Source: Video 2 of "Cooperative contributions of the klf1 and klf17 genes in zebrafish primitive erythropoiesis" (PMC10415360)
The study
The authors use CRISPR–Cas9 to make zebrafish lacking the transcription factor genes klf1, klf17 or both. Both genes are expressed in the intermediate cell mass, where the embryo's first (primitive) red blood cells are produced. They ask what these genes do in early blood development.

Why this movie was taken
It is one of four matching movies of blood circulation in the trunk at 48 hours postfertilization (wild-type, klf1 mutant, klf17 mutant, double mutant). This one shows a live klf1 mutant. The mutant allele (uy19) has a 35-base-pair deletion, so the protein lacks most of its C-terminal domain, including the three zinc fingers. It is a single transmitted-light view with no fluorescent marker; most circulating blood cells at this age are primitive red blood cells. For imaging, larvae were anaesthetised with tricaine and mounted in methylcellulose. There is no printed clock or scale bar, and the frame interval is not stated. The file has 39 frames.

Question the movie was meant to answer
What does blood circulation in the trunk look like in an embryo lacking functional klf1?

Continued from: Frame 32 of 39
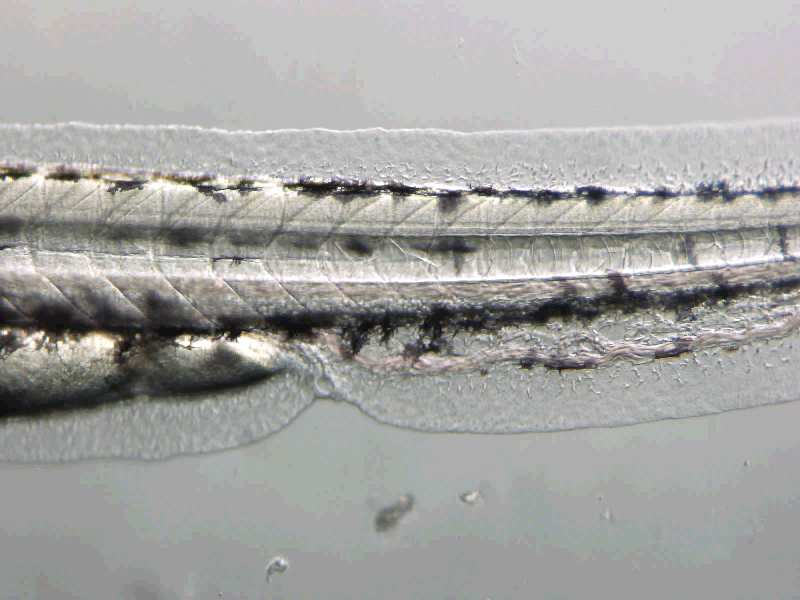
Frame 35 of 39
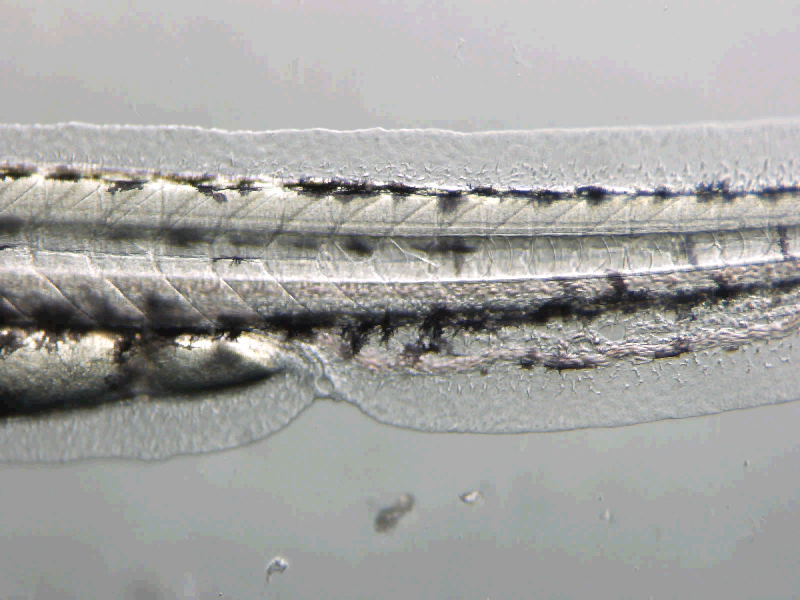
The klf1 mutant's circulation has run down for the fifth time, probably as arterial pressure falls late in diastole. The aortic erythrocytes go from streaks to coarser streaks, then to dashes and finally to small grains packed several abreast beneath the notochord, with no abrupt stop; their tailward shift per frame falls by nearly half over the same frames. The possible early decay in the last note was therefore real. The caudal vein stays banded while the aorta first coarsens, roughens once the aorta is dashed, and now shows short, crowded cells toward the tail and mottled ones near the vent.

Grainy aortic blood has now recurred at about frames 5, 12, 20, 27 and 35, a spacing of seven to eight frames with no missed beat. If this rhythm holds, the next stroke should come around frame 36. The slowed columns look as crowded as in earlier troughs, so the main vessels show no visible loss or pooling of red cells over these beats.

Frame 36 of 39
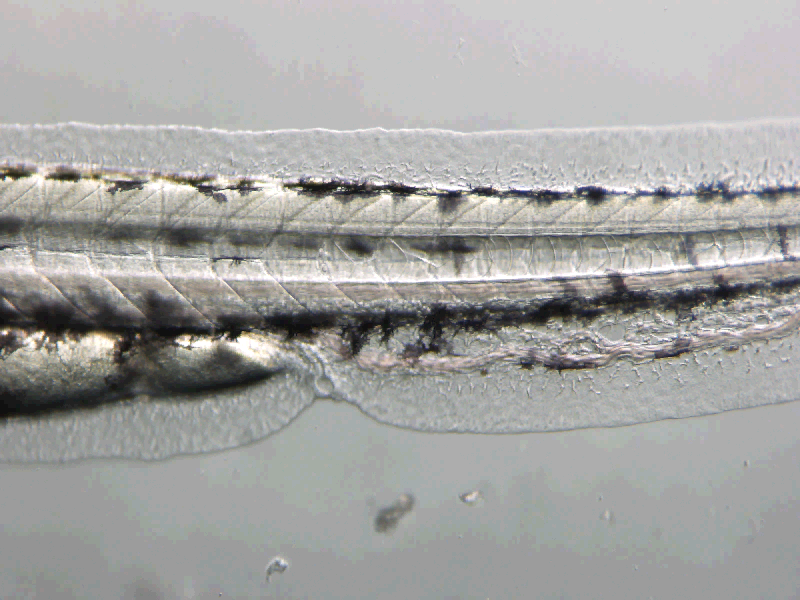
The heart has probably delivered its fifth stroke, within the window predicted in the last note. The aortic erythrocytes, small packed grains one frame ago, are now drawn into long, fine streaks along the whole visible vessel beneath the notochord. Accelerations have now begun at about frames 6, 13, 21, 28 and 36, alternating between seven and eight frames apart, so the klf1 mutant's heart beats steadily with a period near seven and a half frames.

The caudal vein has begun to respond within the same interval. Its tailward cells are merging into smooth bands, while those near the vent remain mottled and parts of the plexus still look grainy. The venous response can therefore start less than one frame after the aortic surge, and the one-to-two-frame lag describes its completion better than its onset. Tail-first smoothing again fits a pulse spreading headward, although vessel depth or width could contribute.

The sudden change from grains to streaks shows that the crowded trough cells were slowed, not stuck.

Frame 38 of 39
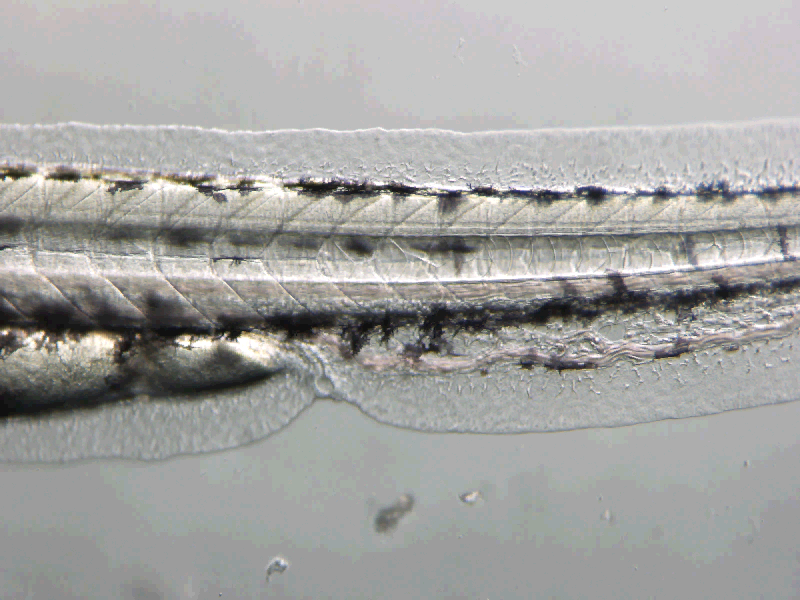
The fifth pulse has passed through to the venous return, and the aortic push is probably just beginning to fade. The erythrocytes in the caudal vein near the vent, mottled at the last note, blend into smooth bands one frame later and stay that way, joining the bands farther tailward and the looping plexus channel. Venous acceleration is therefore again complete about one frame after the aortic surge, with the stretch beside the vent last to smooth.

The aortic cells keep their long, fine streaks for one frame, then form slightly coarser, more distinct streaks beneath the notochord. They remain elongated, so any slowing is slight; because it comes two frames after the stroke, as early decay did in previous beats, it is more likely real than chance variation.

Both columns stay continuous and the vein faintly pinkish, so the klf1 mutant's fifth beat again drives well-filled flow. How normal its cell number or haemoglobin is still requires the wild-type comparison.

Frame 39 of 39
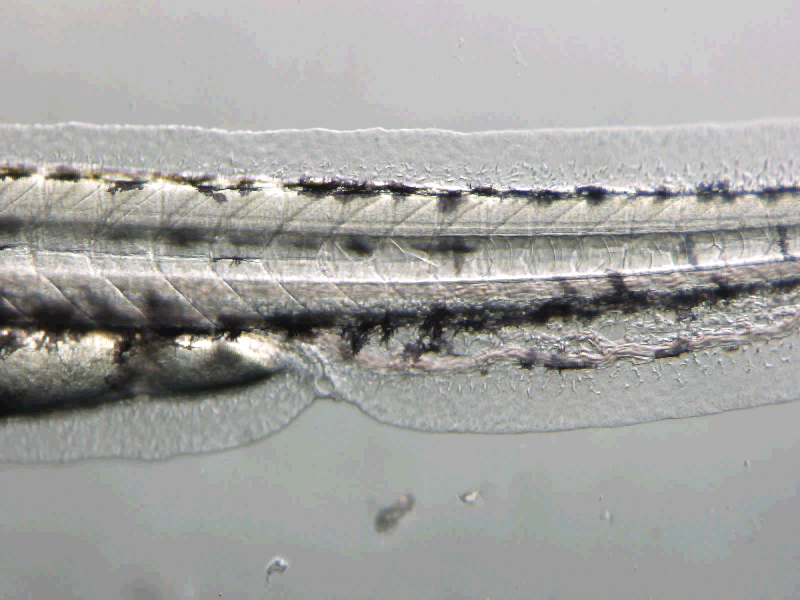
The aortic push of the fifth beat is now clearly fading, which confirms the early decay suspected in the last note. The erythrocytes beneath the notochord, still in elongated streaks one frame ago, have shortened into coarser streaks and dashes, most clearly above and tailward of the vent. The caudal vein is still banded and stays smooth beside the vent, but farther tailward its bands begin to roughen. Venous slowing may therefore also start at the tail end and reach the vent last, while compliant vessels and the plexus probably sustain the return. The movie ends before this sixth run-down reaches its grainy trough.

Across the movie, the klf1 mutant shows five regular surges, each passing from aorta to vein, with crowded columns and a persistent faint tint. Functional Klf1 is therefore not strictly required for primitive red cells to form, enter the vessels and circulate at this age. Klf17 may compensate, but this movie cannot test that. Subtler defects in cell number, maturation or haemoglobin need the matching movies and direct measurements.

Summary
The heart pushes primitive erythrocytes tailward through the dorsal aorta beneath the notochord, and blood returns headward through the caudal vein and its plexus near the ventral fin. Both directions can be seen: when the flow slows, aortic cells shift tailward and vein cells behind the vent shift headward from frame to frame. Erythrocyte motion blur reports speed: fast cells form long streaks and slow cells appear as grains.

In this klf1 mutant, aortic blood began to accelerate at about frames 6, 13, 21, 28 and 36, then slowed gradually to crowded grains near frames 5, 12, 20, 27 and 35. A regular heartbeat with a period near 7.5 frames best explains this. Frames 13 and 28 catch the surge part-way, streaked over the yolk extension and still grainy toward the tail. The caudal vein lagged by about half a frame at the tail end and about one frame near the vent, and smoothed fully one to two frames after the aorta. Compliant vessels and small connecting channels probably delay and soften the pulse. Intersegmental vessels also carried cells, mostly single: some climb dorsally, others descend. Segments, notochord and fins stayed still. The movie ends during a sixth run-down (frame 39). Without a frame interval, heart rate and blood velocity are unknown.

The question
Trunk circulation in this klf1 mutant is active, pulsatile and rich in cells. The two main columns show no visible stalling, pooling or cell-free gaps, although some intersegmental vessels are empty for many frames and one file of cells above the vent almost stops between beats. Frames 5–8 show one surge passing from aorta to vein, frames 12–16, 20–23, 27–31 and 35–38 repeat it, and the slow frames best show the crowding. The matching wild-type movie looks similar: crowded, tinted columns pulsing about every 7 frames. The double-mutant movie shows much sparser, paler flow, though its melanophores hide part of it. The movie answers the descriptive question clearly for this one embryo. It answers the wider question, what klf1 does in early blood, only partly: functional Klf1 is not strictly needed for primitive blood cells to form and circulate. One embryo per genotype cannot exclude milder defects in cell number, maturation or haemoglobin.

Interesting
First, the venous column keeps a faint tint (frames 1, 23, 39), so the mutant erythrocytes may still make haemoglobin. Klf17 may help, because the double-mutant movie is sparser and paler than either single mutant. In separate work, klf17 mutants also still made primitive erythrocytes and haemoglobin (PMC6763433), as expected if either gene can partly suffice. Confidence is moderate for some haemoglobin and low to moderate for compensation. Tint in single movies depends on lighting and focus, so o-dianisidine staining, absorbance and globin RNA across all four genotypes would test this.

Second, each surge seems to travel: down the aorta from head to tail (frames 13 and 28), then headward along the vein, reaching the vent last (frames 22–23 and 36–38). The venous lag grows along the vessel, which a pulse moving through compliant vessels would explain. Vessel depth or width could still contribute. High-speed tracking of labelled erythrocytes with heart recording would separate these.

Third, the intersegmental vessel above the vent holds a packed file of cells that creeps between beats and jumps ventrally about two frames after each aortic surge (frames 6–9, 14–17, 22–25, 29–32, 36–38). It is probably a venous intersegmental vessel; in zebrafish trunks about half become veins (PMC6737902). Why cells crowd there is unknown; high resistance at its outlet or fewer cells entering neighbouring branches are guesses. Artery and vein reporters and cell counts across genotypes would test them.

Fourth, much of the tissue between the aorta and vein is grainy but stationary throughout, apart from the plexus channels. Some grains may be cells of the caudal haematopoietic tissue, where blood stem cells arrive at about two days (PMC9201100). Confidence is low, since plexus walls and stroma look similar. Endothelial and blood-stem-cell reporters in wild-type and mutant embryos would identify them.

